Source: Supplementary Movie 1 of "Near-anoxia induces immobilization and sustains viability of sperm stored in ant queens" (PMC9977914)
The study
Ant queens mate only at the start of adult life and keep the sperm for years in a sac called the spermatheca, where earlier work found the sperm do not move. The authors measure conditions inside this sac and test how oxygen, metabolic inhibitors and pH affect sperm taken from mated Crematogaster osakensis queens.

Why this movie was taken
To compare sperm in two buffers. Sperm from spermathecae were put into phosphate-buffered saline (PBS) in an 8-well chamber slide and filmed on an inverted microscope with a colour camera, without fluorescent markers. Labels name the segments, shown one after another: "Aerobic condition (PBS control)", PBS kept in air for 24 h, and "Hypoxic condition", PBS kept 24 h in a sealed bag with an oxygen-absorbing AnaeroPack pouch (0.4–0.5% oxygen; the pouch also releases CO2). During filming, oxygen from the air can re-enter the hypoxic PBS. A later hypoxic segment is labelled "4 minutes later"; no running clock is visible in the frames seen, and playback speed is not stated. Scale bar 100 µm.

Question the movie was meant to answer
Does the oxygen level of the buffer affect sperm motility, and does motility change with time?

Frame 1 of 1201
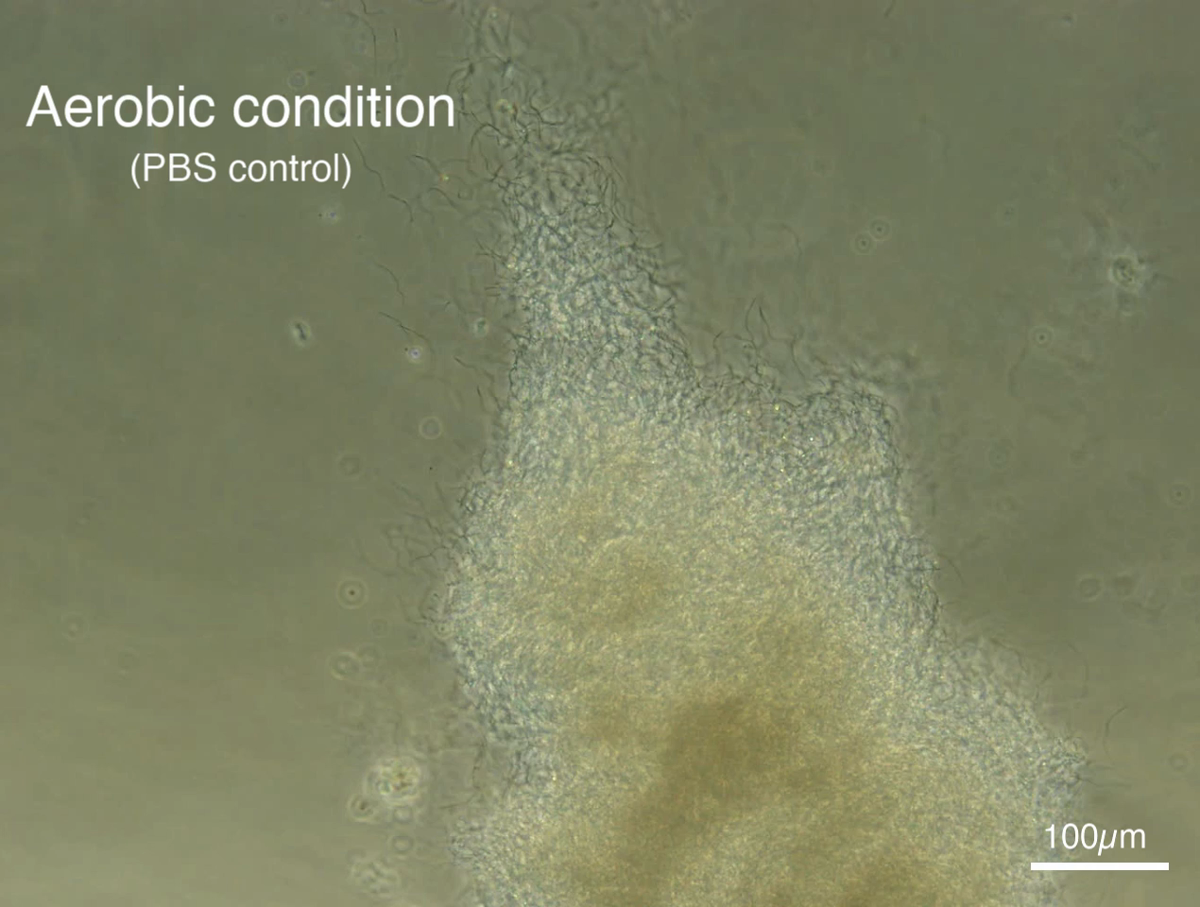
The system is a mass of stored sperm, released from a queen's spermatheca into PBS equilibrated with air. The sperm are still packed together: the clump is hundreds of micrometres across, its centre so thick that it blocks light, and single cells can be told apart only where the margin thins into a fringe. There, fine curved threads, mostly flagella, project into the buffer. The few rounded bodies nearby are probably queen cells or debris from dissection.

In insect sperm generally, dynein motors slide the microtubules of the axoneme to bend the flagellum, using ATP from the mitochondrial derivatives alongside it or from glycolysis. Inside the queen these sperm rest for years, so they must keep the motor intact while holding it off. The experiment asks whether low oxygen helps hold it off, by comparing this aerated control with oxygen-depleted PBS. The pouch's CO2 could also acidify that buffer, so oxygen may not be the only difference.

The fringe flagella are bent and point in varied directions, which fits beating cells but equally fits still ones that dried or settled into curves. One frame cannot show motility; shape changes in the fringe over the next frames will.

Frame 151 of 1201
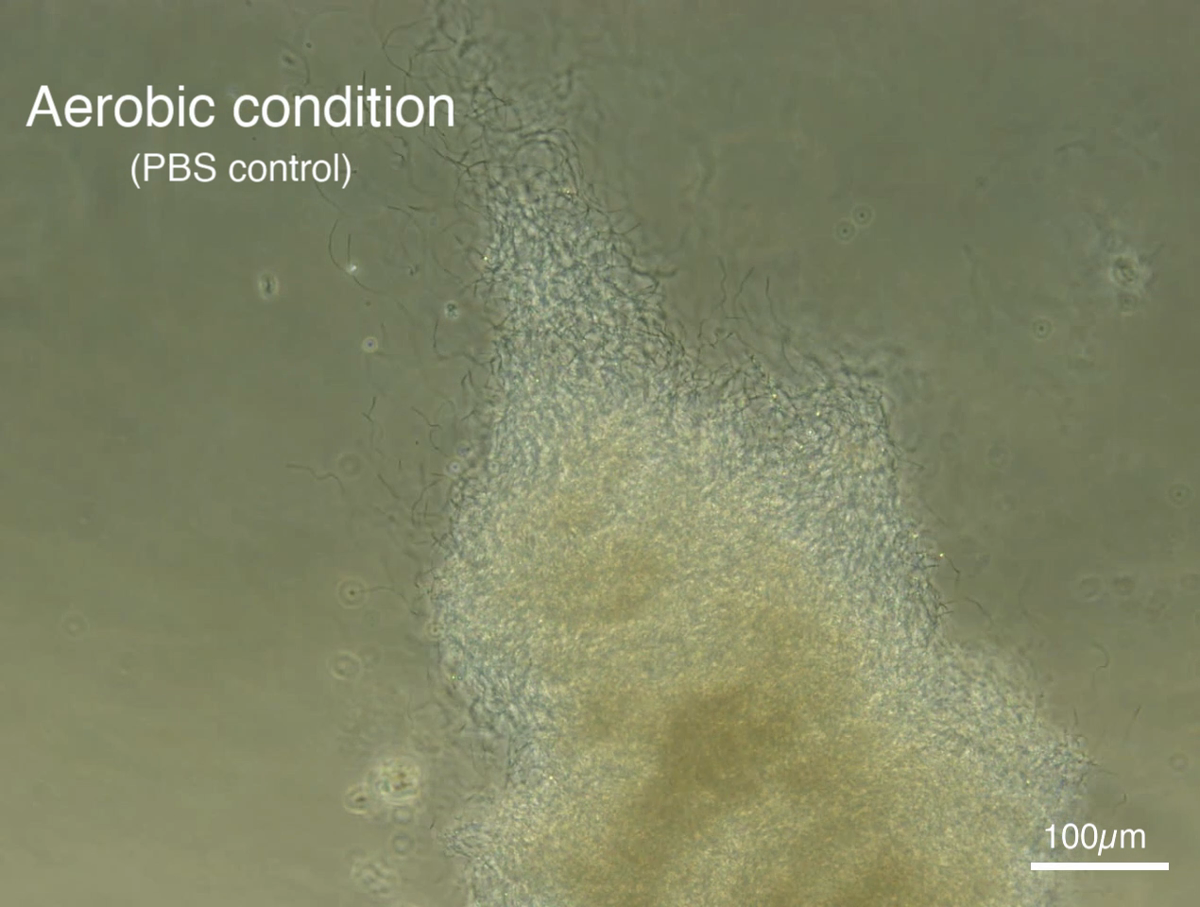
The stored sperm in aerated PBS are moving, so years of rest have left the flagellar motor intact. Along the margin, individual flagella bend into new shapes and change position relative to their neighbours: threads beside the neck curl and straighten, and those on the opposite shoulder project differently in successive views. Motion is not confined to the fringe. The fine texture of the neck, shoulder and thick core loses most of its match over these 150 frames, while a body stuck to the glass beside the mass keeps its pattern, so many packed sperm are probably bending too. Dynein is probably burning ATP along these axonemes, but this segment alone cannot say whether respiration or glycolysis supplies it.

The mass stays together. Its neck shifts sideways by roughly 20 µm, and loose bodies beside it drift the same way but much farther, about 75 µm, while the outline of the core and the stuck bodies hold their place. That drift could be buffer flow, collective pushing by beating sperm, or both; flow alone would not explain the independent reshaping of neighbouring flagella. Few sperm clearly swim free, probably because they remain entangled, and beat rate cannot be judged without the playback speed.

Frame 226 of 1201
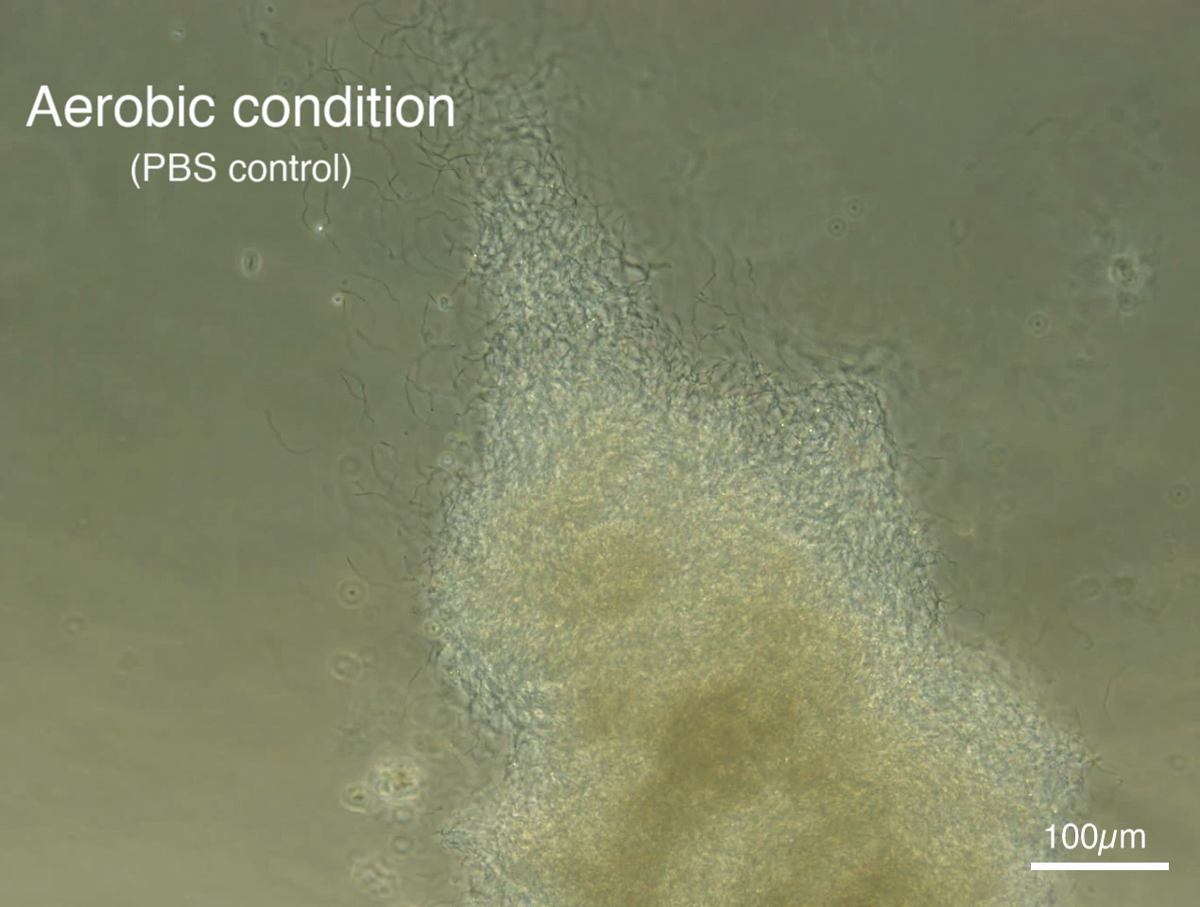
The sperm in aerated PBS keep beating, and the mass is loosening along the left flank of its neck. More separate flagella now lie in the buffer there, some 50 µm or more from the margin, and they curl and straighten out of step with one another. The sperm are probably working free of the entangled bundle, though some of the outlying threads may simply be carried outward by the buffer.

The nearby loose bodies drift up and away from the neck by about 20–40 µm, while those on the far side of the neck and the neck itself move less than about 10 µm. This uneven drift argues against one uniform current as the whole cause. Beating flagella could be stirring the fluid beside them or dragging attached bodies, but bodies at different heights above the glass would also drift at different speeds.

The core stays packed and in place, and fringe motility shows no clear decline.

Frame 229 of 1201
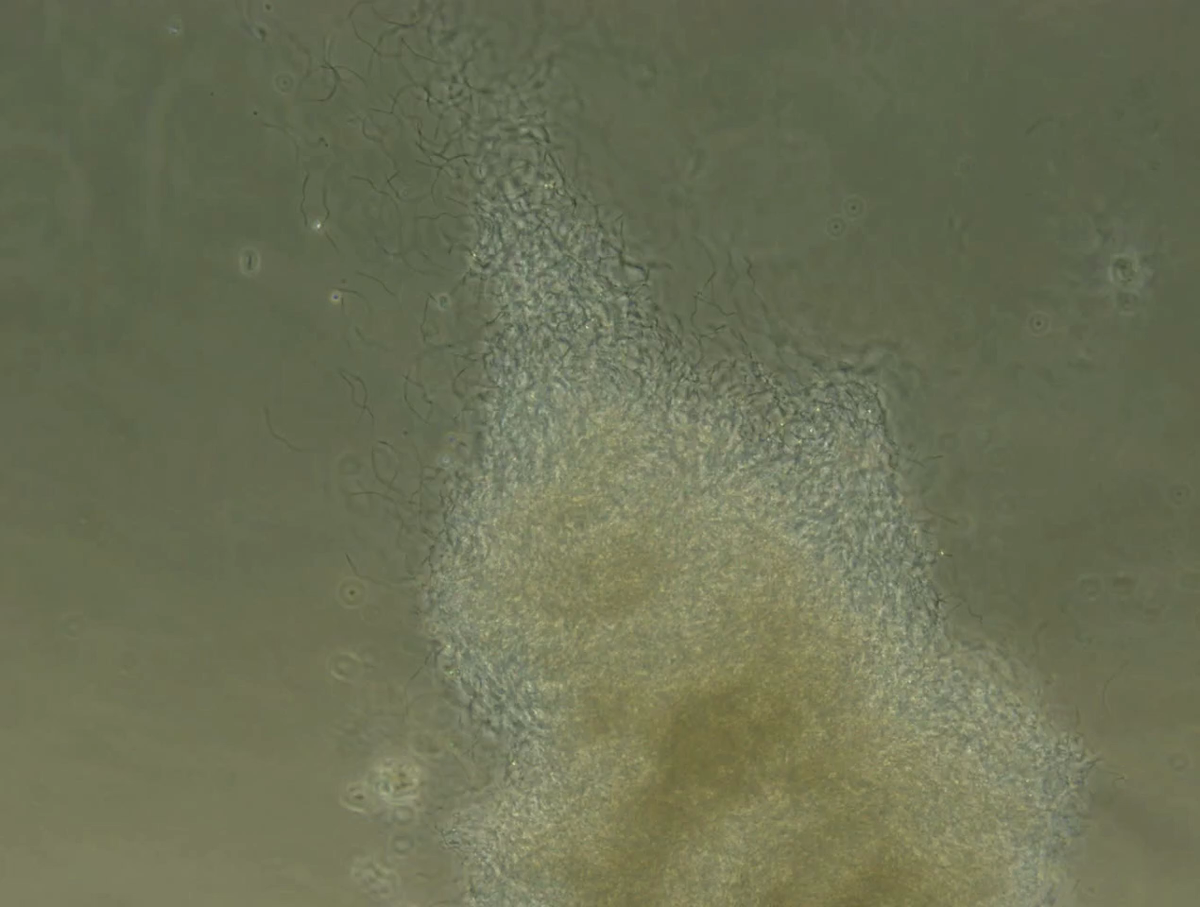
The sperm in aerated PBS do not visibly change state over these three frames. The outlying flagella beside the neck keep almost the same curves, and the loose bodies among them move by no more than about 2 µm. That is too short a span to show a pause in beating, and it cannot separate slow beaters from still cells. The whole field dims evenly as the label disappears, probably an editing fade at the end of the control segment rather than any change in the sperm.

The aerobic baseline is therefore a motile, partly loosened fringe around a packed core, with no loss of movement seen. If low oxygen helps hold the motor off, fringe flagella in the hypoxic buffer should start out stiller than these, then speed up as air re-enters.

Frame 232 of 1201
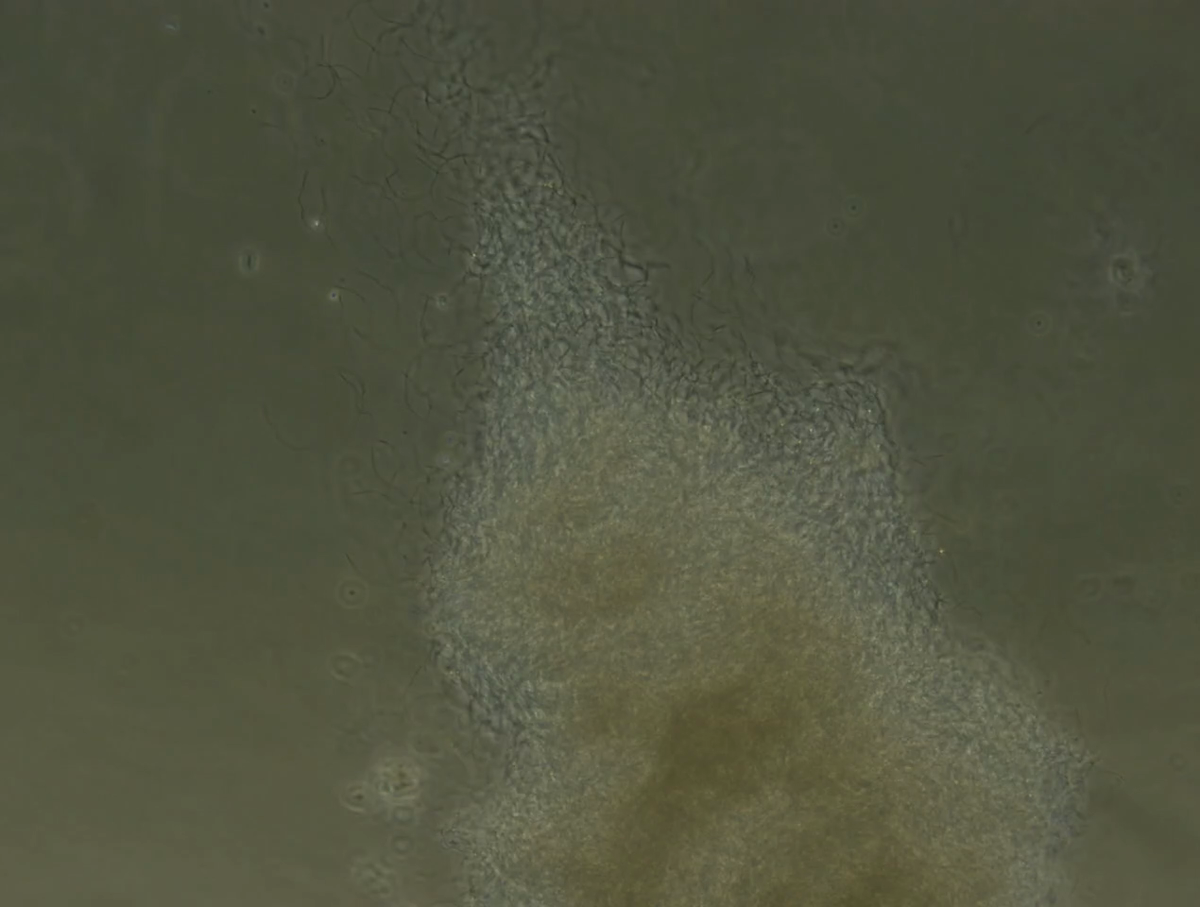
The sperm in aerated PBS show no visible change of state over these three frames. The packed core, the neck and the loose bodies beside it hold their places to within a few micrometres, and the fringe flagella that can still be traced keep nearly the same curves. The finest outlying flagella beside the neck are harder to see only because the field is still dimming evenly, which supports the earlier reading of an editing fade; it is no sign that sperm have left, died or stopped beating.

The control therefore ends with its last readable state unchanged: a motile fringe around a mass that is still mostly entangled. Because the interval is so short and the contrast is falling, these frames add nothing about beat rate or how long motility lasts in air.

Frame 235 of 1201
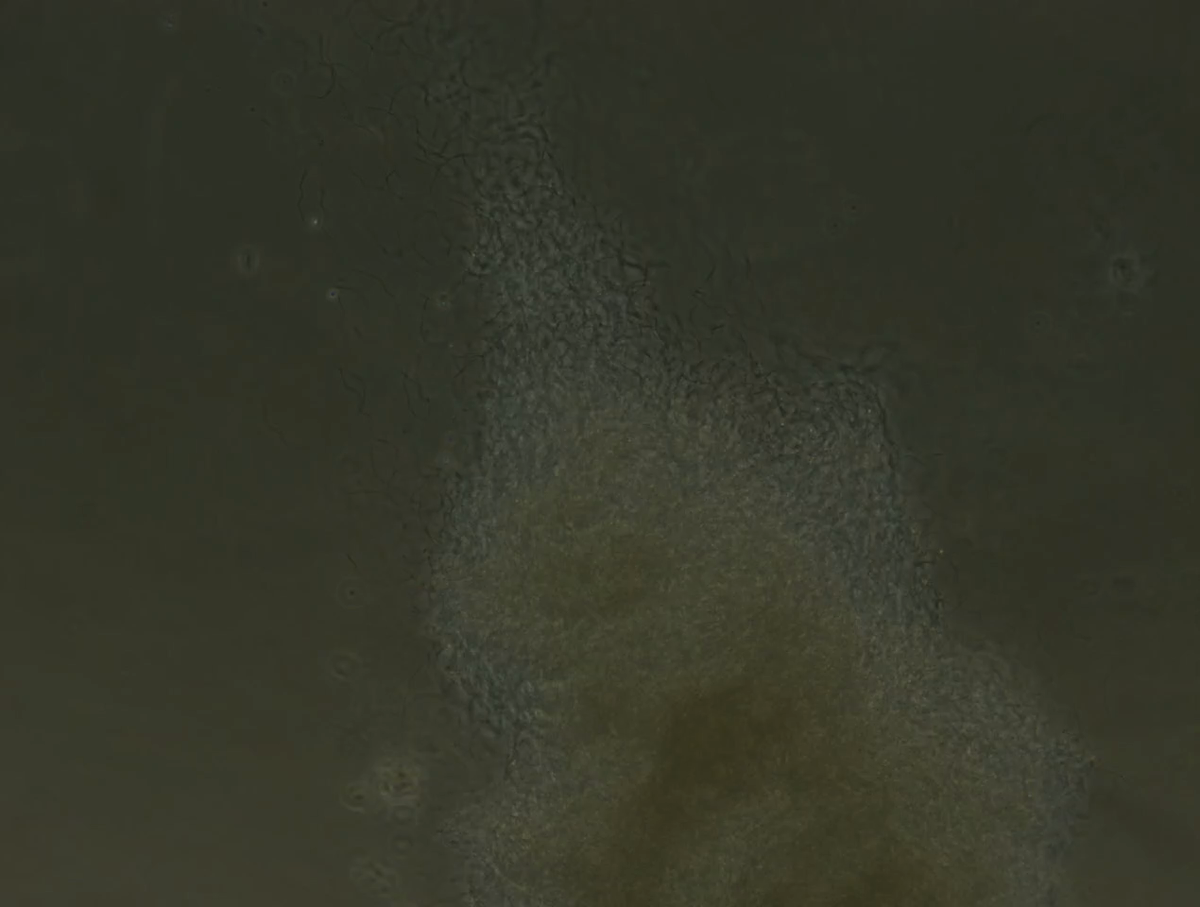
The sperm in aerated PBS show no visible change over these three frames. The packed core keeps its outline and internal texture, the neck and the bodies beside it stay in place, and the flagella still traceable along the upper neck and opposite shoulder hold nearly the same curves. The core and the surrounding buffer darken together, as expected from the continuing fade; a change in sperm packing would alter the mass relative to the buffer.

The most entangled sperm therefore stay bundled to the end of this segment. Bundled does not mean still: earlier in the segment the texture over the core kept rearranging, although the mass is too thick to say at what depth those moving sperm lie or to resolve single flagella. The comparison with low oxygen can therefore use both fringe cells and the pace at which packed texture rearranges.

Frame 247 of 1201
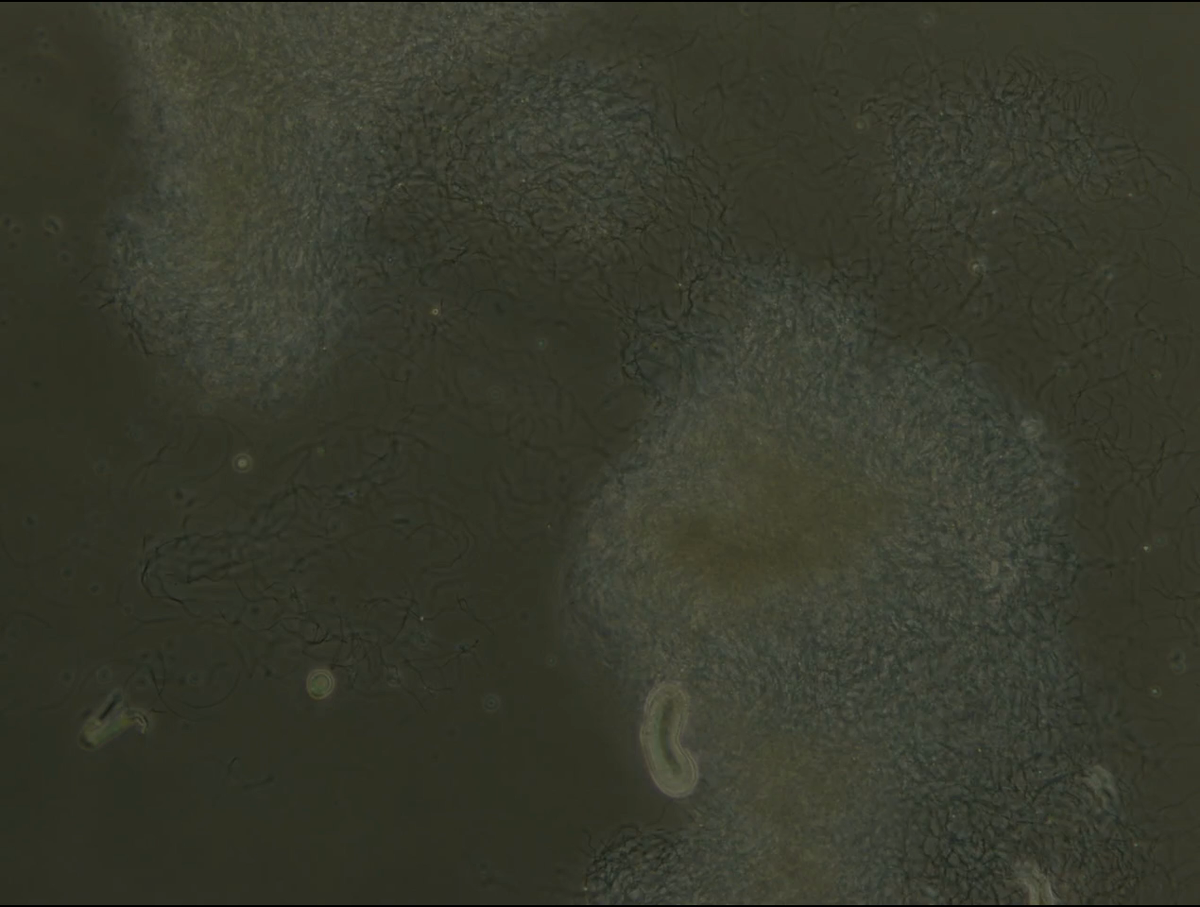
The sperm now in view are a different sample, probably the hypoxic PBS segment, since the control faded to dark and the field returns with new masses, although no label is visible here. Nothing between these frames is therefore a response of the earlier cells.

These sperm lie in several separate masses. One still has a dense, light-blocking centre, while others are thin enough for individual curved flagella to be traced, and many threads lie in the open buffer between them. This looser arrangement probably reflects how the spermatheca was opened and its contents spread; it is not evidence that hypoxia disperses sperm. The kidney-shaped body at the mass margin and the round ones nearby are probably queen tissue or debris.

Whether these flagella are still cannot be judged from one frame. The isolated threads are the best test, being least entangled. If oxygen limits beating, they should hold their curves at first, then start bending as air re-enters.

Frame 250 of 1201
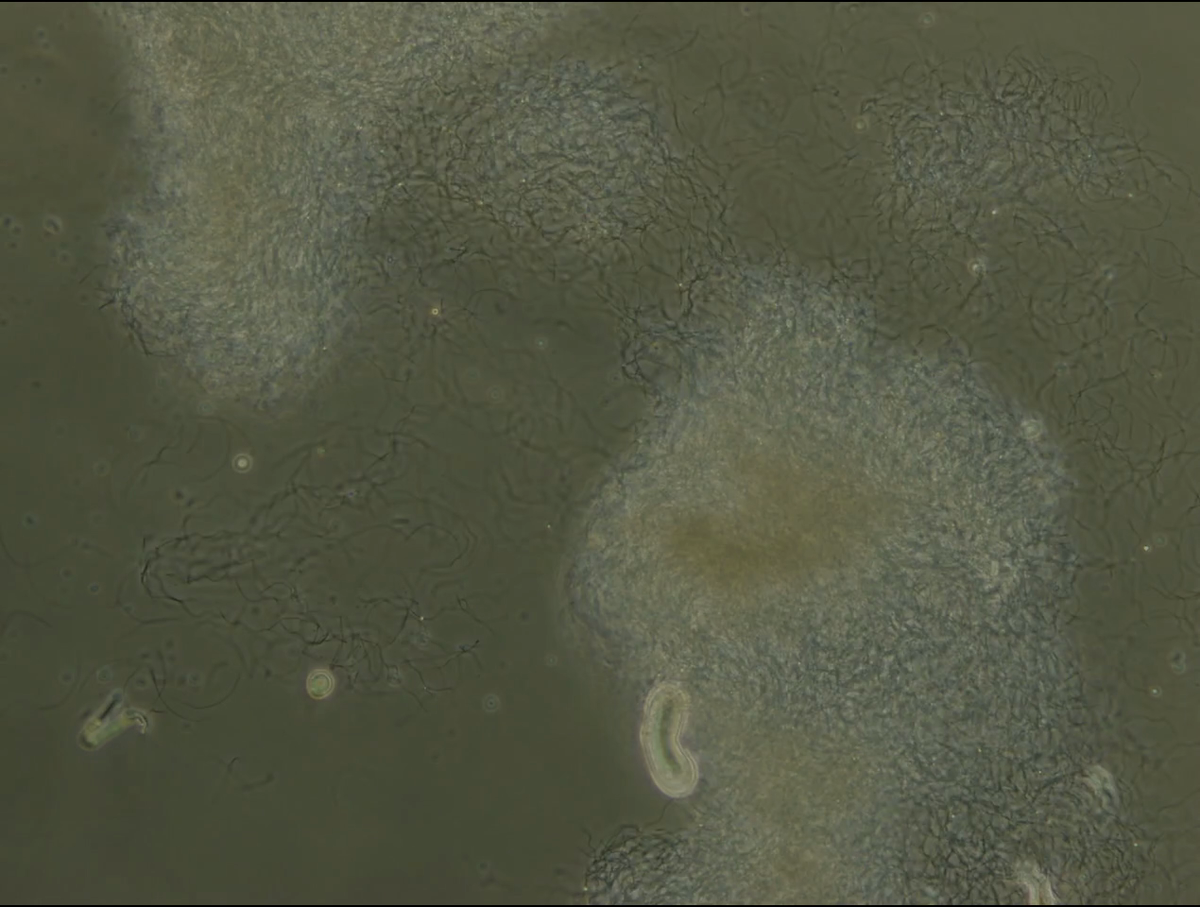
These sperm show no change of state that can be read securely over three frames. The masses keep their outlines and dense centre, and the round and kidney-shaped bodies stay in place, so no bulk flow is carrying the cells. The whole field brightens evenly as the segment fades in, so the flagella that become traceable in the open buffer were probably there already and have not newly left the masses.

The least entangled flagella, including the few lone threads below the loose tangle, hold the same curves as far as their low contrast allows, and so do the better-lit flagella at the tangle's lower edge. If this is the hypoxic sample, that fits the expectation of initial stillness, but three frames would also look like this if the cells were beating slowly.

